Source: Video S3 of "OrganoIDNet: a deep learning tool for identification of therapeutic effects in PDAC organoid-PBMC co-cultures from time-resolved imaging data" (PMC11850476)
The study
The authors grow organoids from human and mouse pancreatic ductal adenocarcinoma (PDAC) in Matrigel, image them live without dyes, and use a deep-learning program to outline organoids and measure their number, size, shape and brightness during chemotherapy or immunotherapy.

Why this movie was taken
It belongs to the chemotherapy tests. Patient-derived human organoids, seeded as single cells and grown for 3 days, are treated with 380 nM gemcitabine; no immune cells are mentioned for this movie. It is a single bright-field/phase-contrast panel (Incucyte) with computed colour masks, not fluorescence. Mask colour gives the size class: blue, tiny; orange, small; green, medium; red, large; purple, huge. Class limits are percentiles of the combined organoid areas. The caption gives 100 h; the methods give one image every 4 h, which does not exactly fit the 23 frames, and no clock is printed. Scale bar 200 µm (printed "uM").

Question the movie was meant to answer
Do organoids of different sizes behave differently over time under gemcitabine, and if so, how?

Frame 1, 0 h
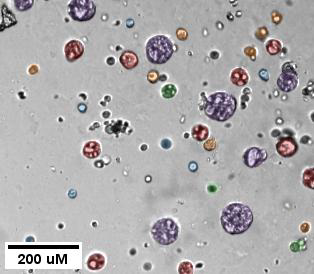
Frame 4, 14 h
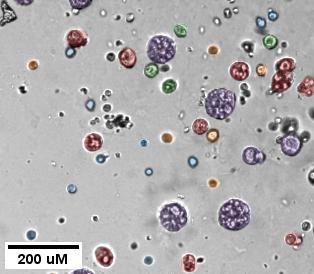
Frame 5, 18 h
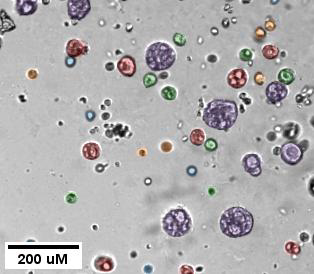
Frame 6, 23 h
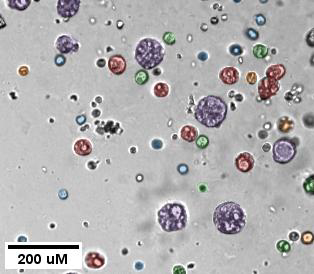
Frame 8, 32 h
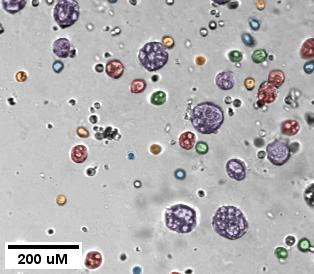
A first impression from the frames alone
The cystic lobe may come from a small body that the migrating organoid overran. Seen: a dark, near-stationary body about 25 µm wide keeps its place relative to the debris cluster from 0 to 36 h. I can no longer identify it from about 41 h, as the left lower organoid reaches that spot. A bright, sharply bounded compartment appears at 59 h within roughly 25 µm of the body's old position, bulges by 64 h and is a separate rounded lobe by 68 h. Inference: the organoid may have engulfed or fused with the small body, which then became or seeded a fluid-filled compartment. The lobe would then be a foreign unit, not one pinched off by the organoid. Simple overlap in depth, or coincidence with the organoid's own lumen, remains possible.

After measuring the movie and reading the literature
Small dark body does not become the lobe
In the one event examined, a dark speck in the path of a growing pancreatic tumour organoid can still be seen on the organoid's outer rim while a fluid-filled lobe forms beside it, so the speck did not turn into the lobe; a bright cavity already inside the organoid is the likelier source.

Untested first: no clonal label or depth stack exists, so the lobe's founder cells cannot be identified here. What can be tested is whether the dark body disappeared. It did not.

Seen. One body and one lobe were followed in one organoid. The body is about 22 µm across early and 14 µm at 50 h, and drifts about 18 µm relative to a neighbour by 36 h. It seemed to vanish because the field jumps by up to about 39 pixels between frames. After registration it stands clear of the organoid at 41, 45 and 50 h, touches the rim at 55 h, and remains a distinct dark spot on the rim or in the notch at 59-73 h. Its blob peak stays within about 8 µm from 50 to 73 h. The compartment and lobe are present at the same time in four of four frames (14-17), about 33-51 µm away, with a clear dark band between them in three and a weak one in the fourth. The first reader's own refutation condition is met: the body as a whole did not become the lobe.

Against this: a coarser filter missed the body at 59 h and gave a nearer dark peak, 27 µm from the lumen, at 64 h; extra peaks occur at fine scale. The body also shrank before contact, so a contribution of shed material cannot be excluded.

Inferred. A bright cavity lies inside the organoid's upper-right part at 50-55 h, 39-50 µm from the body, and links backward to 36 h at all four thresholds tried. I infer that the lobe is this cavity bulging outward. However, its growth before the bulge depends on threshold (none at one of four), it fragments at 55 h at the two highest, and the early links run through a patchy network. A second organoid at another depth is possible, and any triggering role of contact is untested in one event.

Context. A two-chambered organoid occurs in untreated movie S4, and large cystic forms occur in untreated HO1, so such shapes do not require gemcitabine. The four other movies were only sampled by eye. The searched text and Figs 1-5 do not report this event; Fig. S1 could not be opened. The nearest opened paper, PMC11269295, already describes microlumens that swell and fuse in mouse PDAC organoids; this adds only an unlabelled example.

Conclusion: the body exists, its disappearance is a tracking error, and its conversion into the lobe is refuted in this event. Low interest.

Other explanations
1) The body was engulfed and became the lobe (first reader). For: lobe appears within about 40 µm soon after contact. Against: both visible at once in 4 of 4 frames. About 2%.
2) Part of the body (a cell or shed material) seeded the lobe. For: it shrank from 22 to 14 µm before contact. Against: shrinkage came before contact and the cavity was already inside the organoid. Not testable without labels. About 3%.
3) Contact triggered the bulge without supplying cells. For: contact at frame 13, compartment at 14. Against: cavity precedes contact; bulge is on the right flank, not at the contact point; n = 1. About 6%.
4) Another organoid at a different depth came into focus there. For: single plane; two-chamber forms in MOESM4 and mergers in MOESM2; the precursor cavity's growth is not robust. Against: no separate approaching outline is seen. About 12%.
5) Mask or drift artefact: rejected, seen in luminance after registration.

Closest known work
Nearest, PMC11269295 (opened, passages): mouse PDAC organoids form clear microlumens by fluid intake that nucleate, swell and fuse, and dark lumens by cell death. Same: bright internal cavities in PDAC organoids. Differs: mouse, branched, collagen, no protruding lobe. Nothing is left as new here beyond one unlabelled example.
PMC12238380 (opened, passages): pancreatic spheres and MDCK cysts gain several lumens that fuse to one; not tumour or drug.
PMC7903752 (opened, passages): pancreas and cholangiocarcinoma organoids show fusion, migration, luminal constriction and spontaneous budding; no small body.
PMC6514079 (opened, passages): migrating chicken gut organoids collide and fuse; closest to the first reader's idea.
PMC10483614 (abstract only): cancer clusters form heteroclonal aggregates by migration.
PMC12807866 (abstract only): pressure and proliferation shape pancreatic lumens.

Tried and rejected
Template matching to the debris cluster scored low and jumped off it by frame 8; pairwise registration on a large patch was used (correlation 0.50-0.69 for frames 2-22, 0.19 for frame 23). The darkest-pixel tracker jumped to organoid edge or wall after frame 13 and is not used there. Threshold segmentation of the body merges with the rim from frame 13. The coarse blob filter missed the body at frame 14; a finer one found it. I first read the cavity as clearly enlarging before the bulge; the four-threshold test does not support that robustly, so the claim is dropped. I also first listed frame 16 as having a clear dividing wall; it is weak.

